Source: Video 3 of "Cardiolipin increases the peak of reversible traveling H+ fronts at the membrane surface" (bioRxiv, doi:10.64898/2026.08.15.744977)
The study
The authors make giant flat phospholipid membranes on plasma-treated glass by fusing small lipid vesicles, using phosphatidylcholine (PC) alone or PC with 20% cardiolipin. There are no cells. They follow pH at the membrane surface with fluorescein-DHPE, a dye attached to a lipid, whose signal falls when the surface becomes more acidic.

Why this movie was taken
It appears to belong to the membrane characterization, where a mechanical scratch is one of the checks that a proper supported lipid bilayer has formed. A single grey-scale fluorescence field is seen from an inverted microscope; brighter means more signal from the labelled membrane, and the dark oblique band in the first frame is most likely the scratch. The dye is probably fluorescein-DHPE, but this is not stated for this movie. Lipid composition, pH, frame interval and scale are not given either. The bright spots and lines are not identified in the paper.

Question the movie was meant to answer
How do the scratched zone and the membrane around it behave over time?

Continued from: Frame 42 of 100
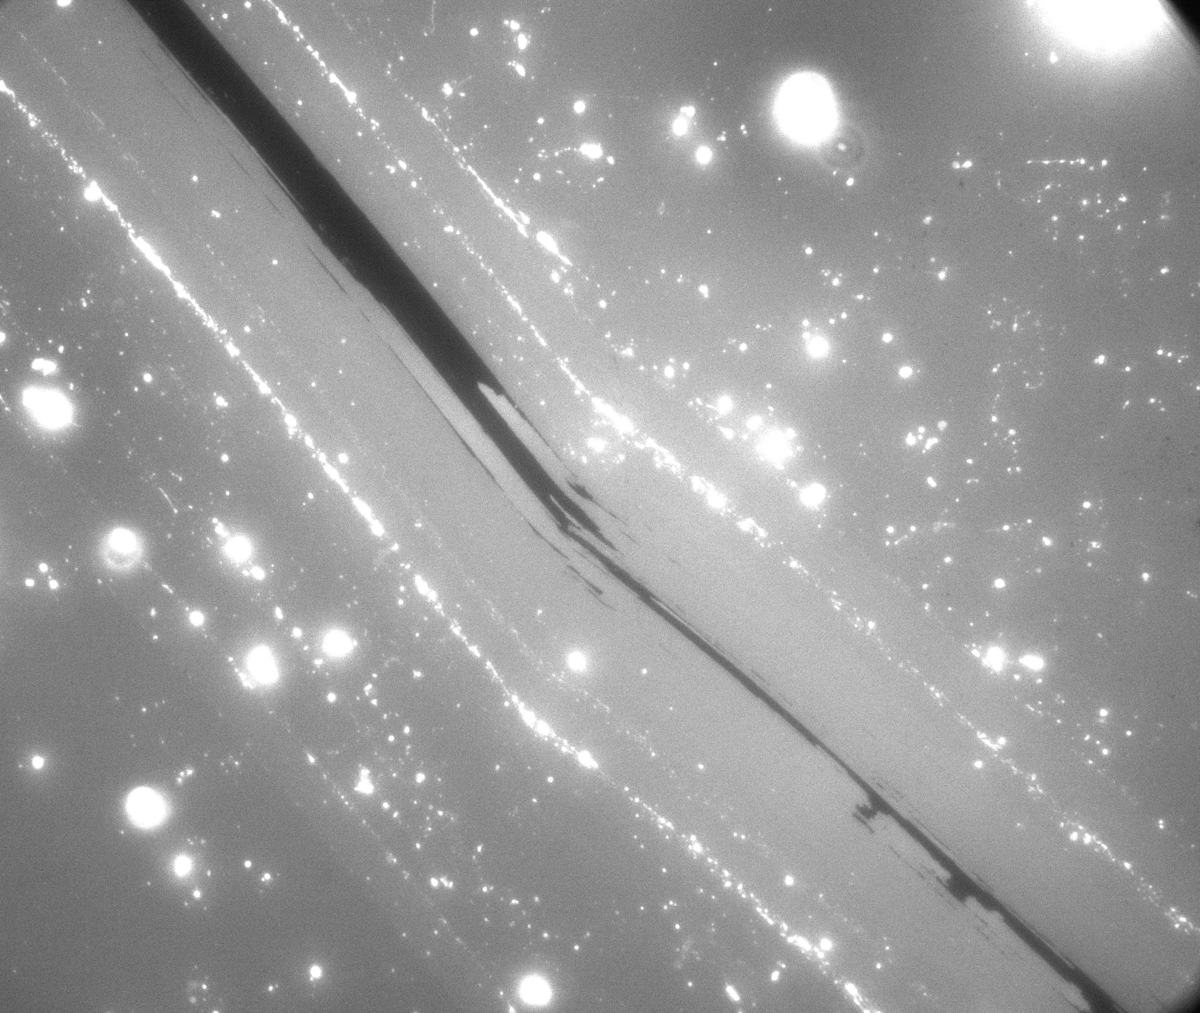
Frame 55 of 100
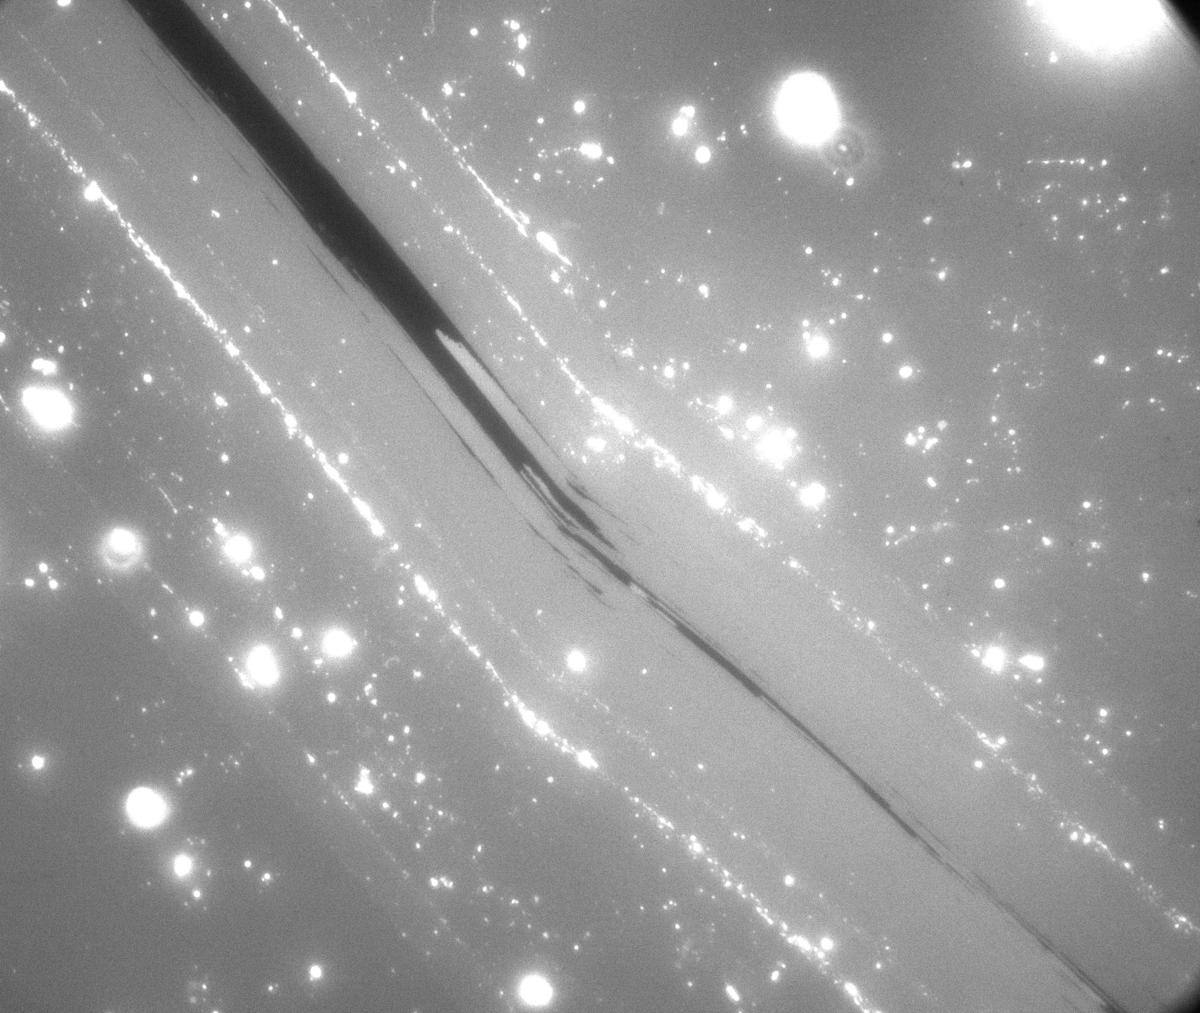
The membrane now closes much of the last lane beyond the bend and bridges it in more than one place. Near the end farthest from the bend, steps run in from several points and reduce the lane to islands and then faint traces, the first break appearing about midway through this interval. At about the same time a short bright neck forms just past the bend and persists, although a thin slit still runs along one side of it. Fusion is therefore quick once edges touch, but a narrow seam can stay bare beside it.

From the neck, and from the far end toward it, thin strips lengthen along the lane and leave fine slits at their sides, so spreading there is lengthwise rather than across. The lane's groove or residue thus slows the sheet without stopping it, and membrane takes it over one narrow strip at a time. The image softens gradually here, so the faintest remnants may be narrow slits blurred by focus rather than partly covered glass.

Toward the wide end, the tongue opposite the finely grooved side advances lengthwise, leaving a thin slit behind it, and a second strip starts near the bend on the grooved side. The gap ahead of them hardly changes, supporting the idea that this end waits for steps to arrive. Most deposits stay unchanged, so none is clearly feeding this growth.

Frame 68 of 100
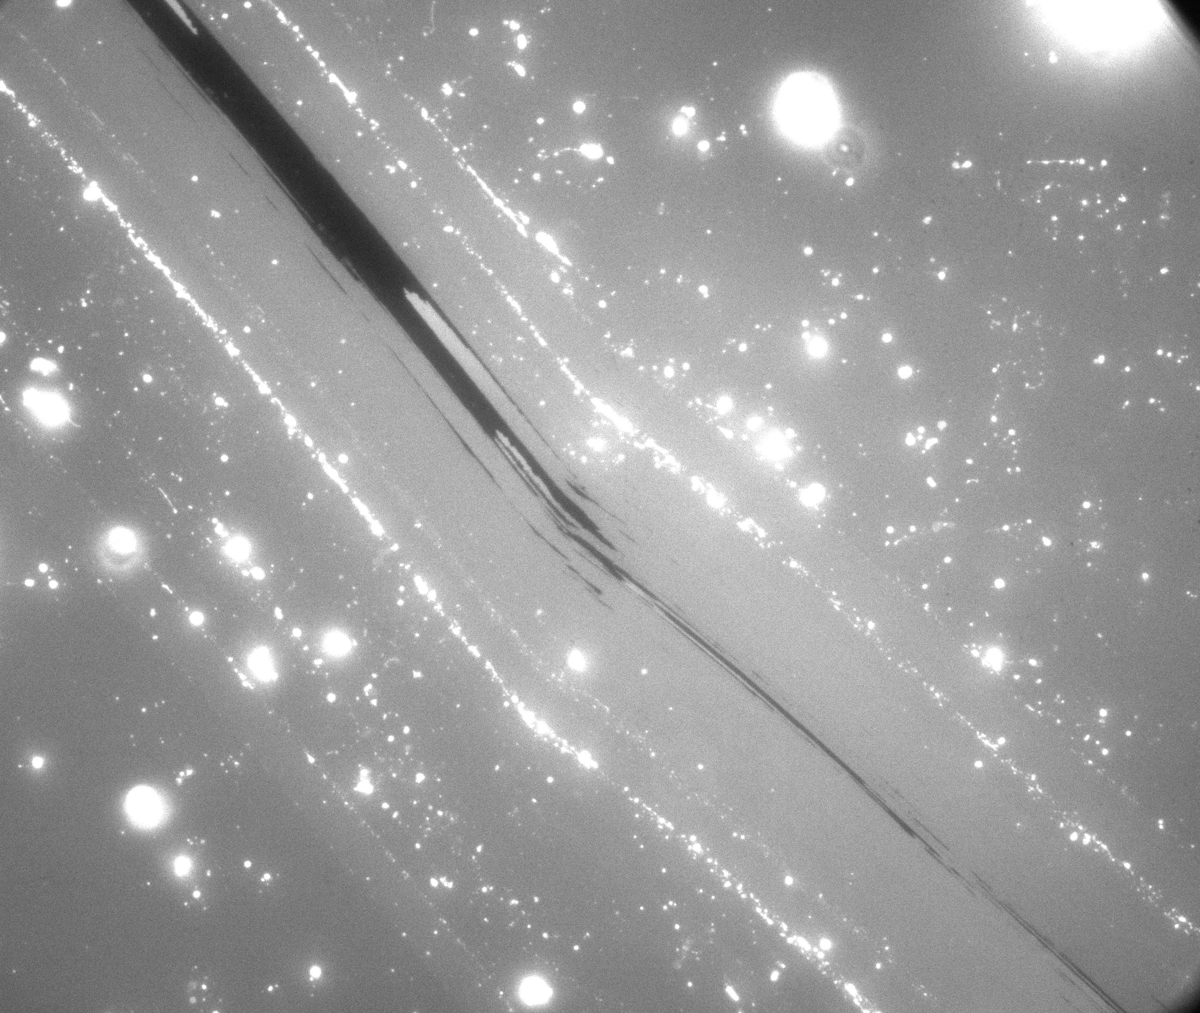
The membrane is now closing the wide end by steps converging from both directions, which supports the idea that this end was waiting for steps to arrive. The tongue opposite the finely grooved side and the strip near the bend both extend steadily toward the wide end at similar speeds. On the tongue's margin, a new sheet edge enters from outside the view. Ahead of the tips the gap barely narrows, so wetting still runs lane by lane.

Beyond the neck, the last wide piece of the dark lane is consumed from both ends at once: one membrane strip advances from the neck and another comes back from the far side, and they meet, leaving two thin slits along the edges. Joined edges thus vanish again without a visible seam, while the lane's margins resist being crossed. Fine slits that seem to appear farther along are probably just in sharper focus, because the whole field sharpens in a single frame, and are not new tears.

One large deposit near the outer beaded line abruptly shrinks to a small spot, probably by rupturing or detaching. Edge growth does not visibly quicken, so it is not clearly feeding the sheet.

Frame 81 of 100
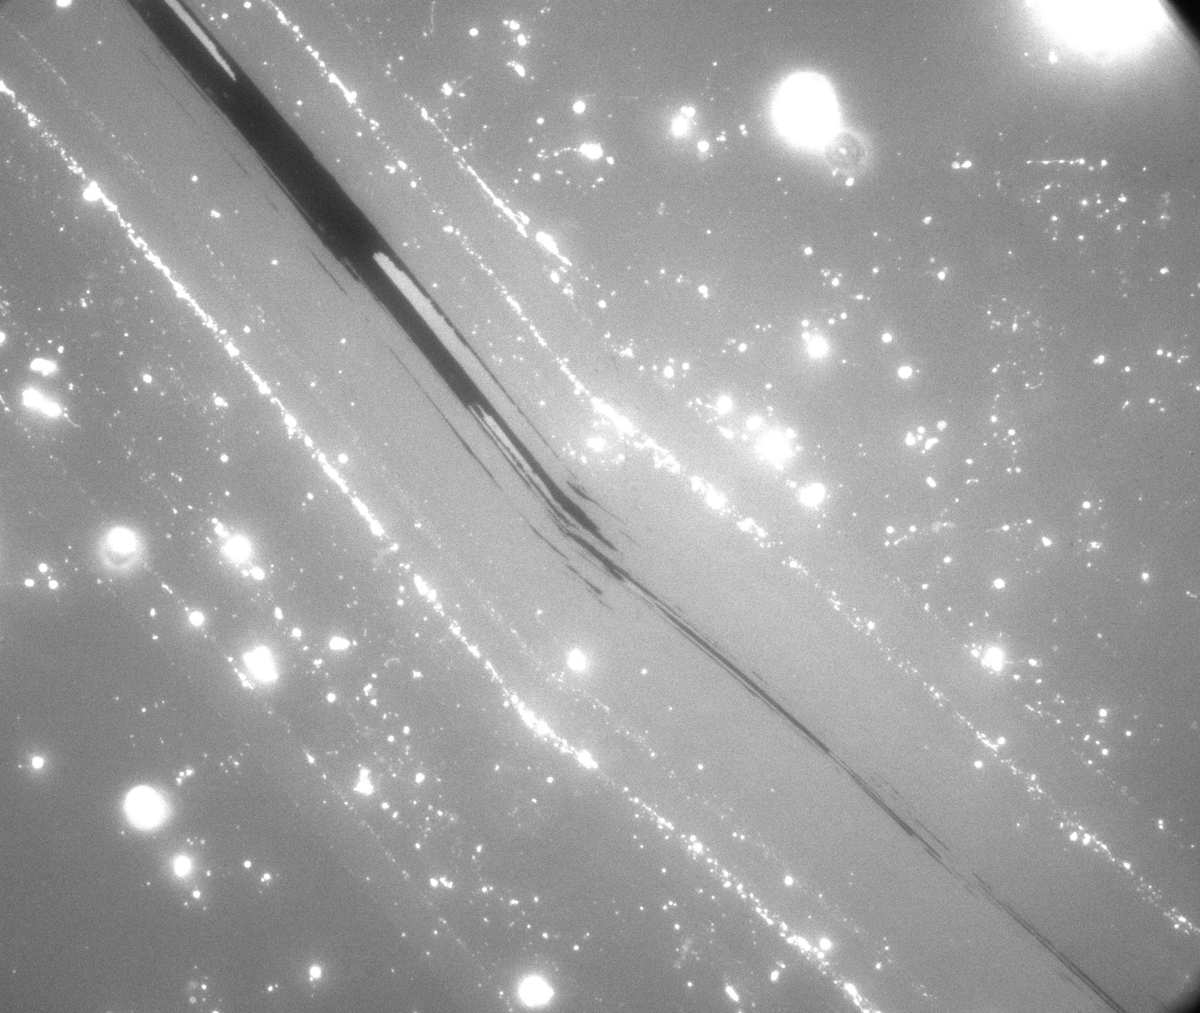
The membrane is still closing the wide end by wetting along the scratch. On the margin opposite the finely grooved side, the tongue and the sheet edge that entered from outside the view advance steadily toward each other, shortening the bare stretch between their tips by about a third. The gap there hardly narrows. The strip on the grooved margin also lengthens, but somewhat more slowly. The tongue has still not filled the thin slit behind it, so crossing that boundary probably remains harder than following the lane.

Beyond the neck, part of the remaining dark lane becomes paler and thinner, leaving a blunt step; membrane there is probably filling the last strip lengthwise.

Two large deposits outside the beaded line shrink, each over a few frames: one early in the interval, the other at its end. Both probably rupture or detach. The tips do not surge after the first loss, so it offers no evidence of feeding the sheet; the second is too recent to judge. Lipid drawn from the broad surrounding membrane could sustain this growth.

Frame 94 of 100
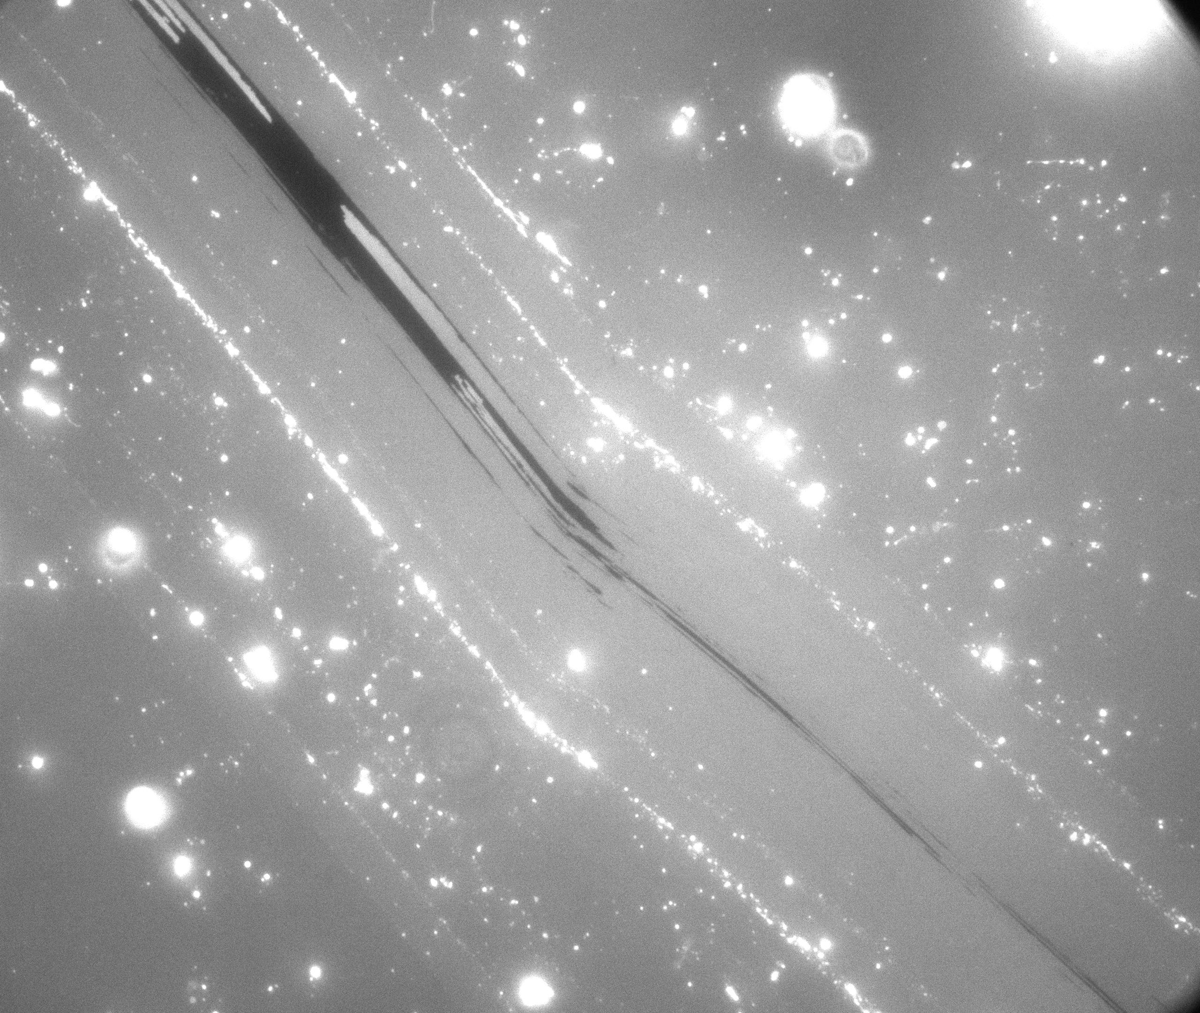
The membrane is now closing the wide end from both margins, still by wetting lengthwise. Opposite the finely grooved side, the two approaching edges advance at similar, steady rates and roughly halve the bare stretch between their tips, but have not met. The strip on the grooved margin follows more slowly and its front splits into several thin fingers. Early in this interval, two new narrow strips enter from outside the view, in the middle of the gap and nearer the grooved margin, and advance side by side. This supports separate grooves or residue lanes guiding each edge. The slit behind the tongue persists. Beyond the neck, the remaining lane narrows further, its blunt step retreating toward the neck.

Also early on, a large deposit far from the scratch shrinks modestly as a dim halo appears beside it, then broadens into a diffuse zone. Dye-poor lipid may be entering and mixing laterally, which would fit a fluid sheet, though local acidification would look alike. A ringed vesicle touching this deposit shows a clearer, brighter rim afterwards. At almost the same time a deposit beside the beaded line near the bend collapses within a frame. The tips do not clearly quicken after these losses, so direct feeding remains unsupported.

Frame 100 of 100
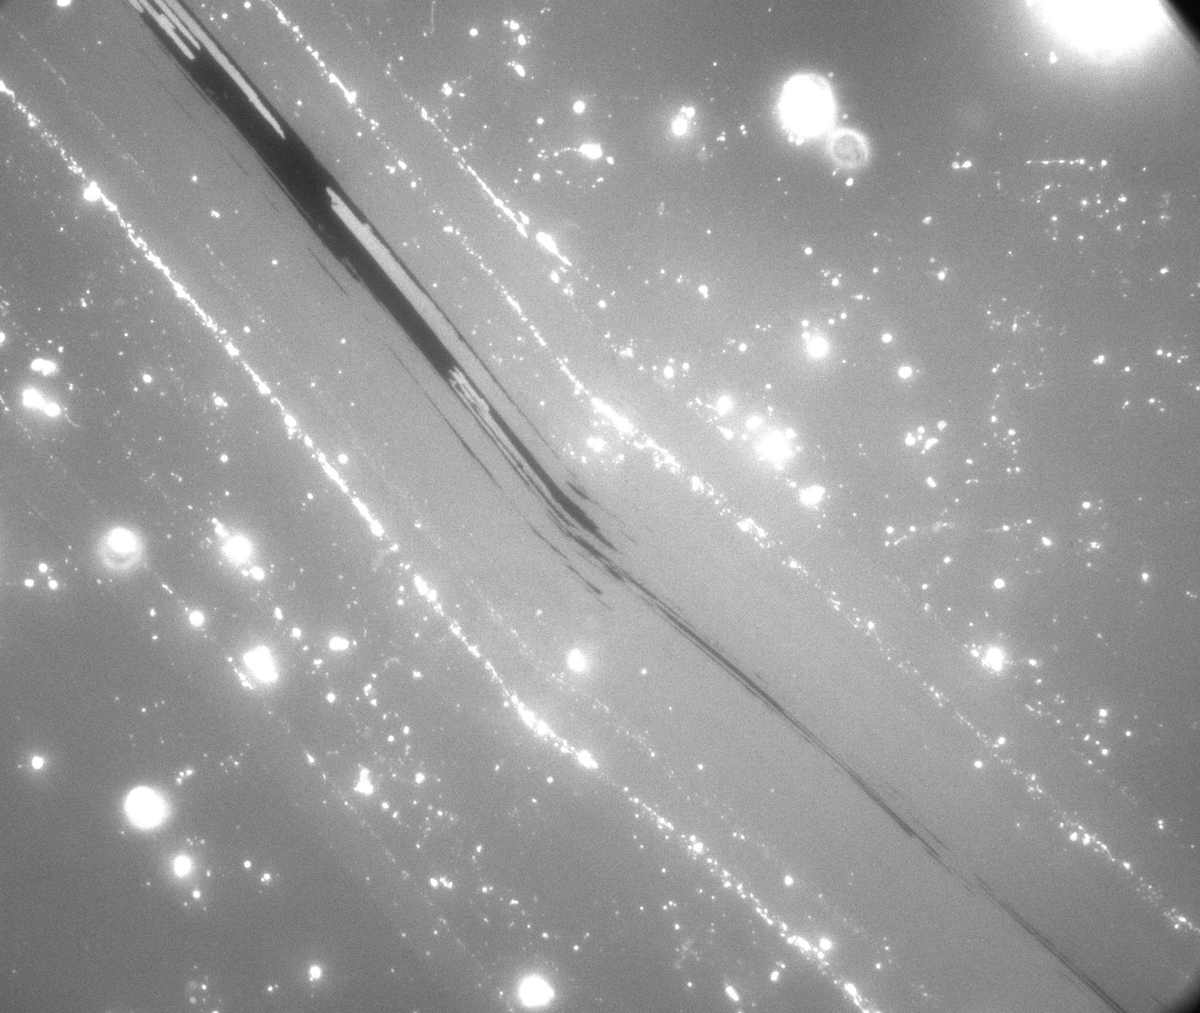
The membrane is still closing the wide end when the movie stops, and the last bare stretch is shortening without having been bridged. The tongue and the opposing edge keep approaching at similar, steady rates, cutting the gap between their tips by roughly another third. The tongue's front becomes stepped, with one narrow strip leading, much like the fingers on the grooved margin. A single sheet thus meets uneven resistance at its tip, which fits narrow grooves or residue lanes. The two narrow strips that entered from outside the view lengthen at about the same rate, while the grooved-side fingers gain little. The slit behind the tongue and the thin lane beyond the neck hardly change.

Over the whole movie, roughly nine-tenths of the bare track was recovered by a cohesive, spreading sheet whose edges fused, as expected of a fluid supported bilayer rather than stuck vesicles. Adhesion to glass probably drove it and the scratched surface steered it. Lipid diffusion was not measured directly, and surface pH cannot be read from this signal alone.

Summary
The system is a cell-free phospholipid sheet on plasma-treated glass, apparently a supported bilayer. In such films, lipids can move sideways over a water layer 1–2 nm thick [PMC5449048], and adhesion to bare hydrophilic glass can pull a torn edge outward. The frame interval is not given, so times are frame numbers.

At frame 1 the scratch has removed most labelled lipid from the track. By frame 15 both edges have crept inward as sharp, cohesive fronts, fastest at the start, and about a third of the area bare at frame 2 is covered, while most deposits beside the track stay in place. The fronts are stepped by about frame 15 and then advance mainly along the scratch, probably steered by grooves or residue. Tongues merge by frame 29, and by frame 42 about four-fifths is covered and the half beyond the bend is reduced to a narrow lane. Between frames 42 and 68 that lane is bridged at several places and filled by strips running in from its ends, leaving fine slits. From frame 60 to 100, tongues converge lengthwise on the wide end, which remains open with roughly nine-tenths of the track covered. Several deposits shrink without visibly quickening the fronts; lipid drawn from the surrounding sheet probably sustains the spreading.

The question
The scratched zone progressively refills with labelled membrane. Sharp edges advance (frames 1–15), join without a visible seam (by frame 29, and again around frame 64) and leave a few thin slits and an open stretch at the wide end (frame 100). The surrounding membrane stays continuous and its deposits mostly stay put, so the sheet probably flows past them.

The movie answers how the zone behaves clearly, but only partly whether this is a proper fluid bilayer. Cohesive spreading and fusion argue against a dried film or stuck vesicles. They do not show that there is just one bilayer, nor measure lipid diffusion, and surface pH cannot be read from this signal.

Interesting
1. The sheet spreads much faster along the scratch than across it. At the wide end the gap kept essentially the same width from about frame 18 until a tongue arrived, while the tongue advanced about one gap width every 12 frames. Grooves or residue lanes probably pin the edge. I am confident of the anisotropy, less of the cause. Atomic force microscopy of the track, or patterned gaps without scratching, would test it.

2. Newly spread strips are brighter than the older sheet beside them, by about 15–20% when fresh, and one strip laid down by frame 29 fades to nearly the older level by frame 68. They may be less bleached, less self-quenched, or less acidic at their surface. The fading fits lateral mixing or bleaching and makes a lasting extra bilayer less likely. I am fairly sure of the difference, unsure of the cause. A pH-insensitive lipid dye, varied label density and a height measurement would separate these.

3. Some deposits collapse abruptly, and at least three losses leave a dim halo (around frames 8, 10 and 83). The first halo more than doubles in width within four frames as it grows shallower. Vesicles may rupture and add dye-poor lipid that mixes laterally, or release acidic contents. The spreading is measured; the cause is a guess. Two-colour imaging with a pH-insensitive lipid dye, plus photobleaching recovery nearby, would test it.

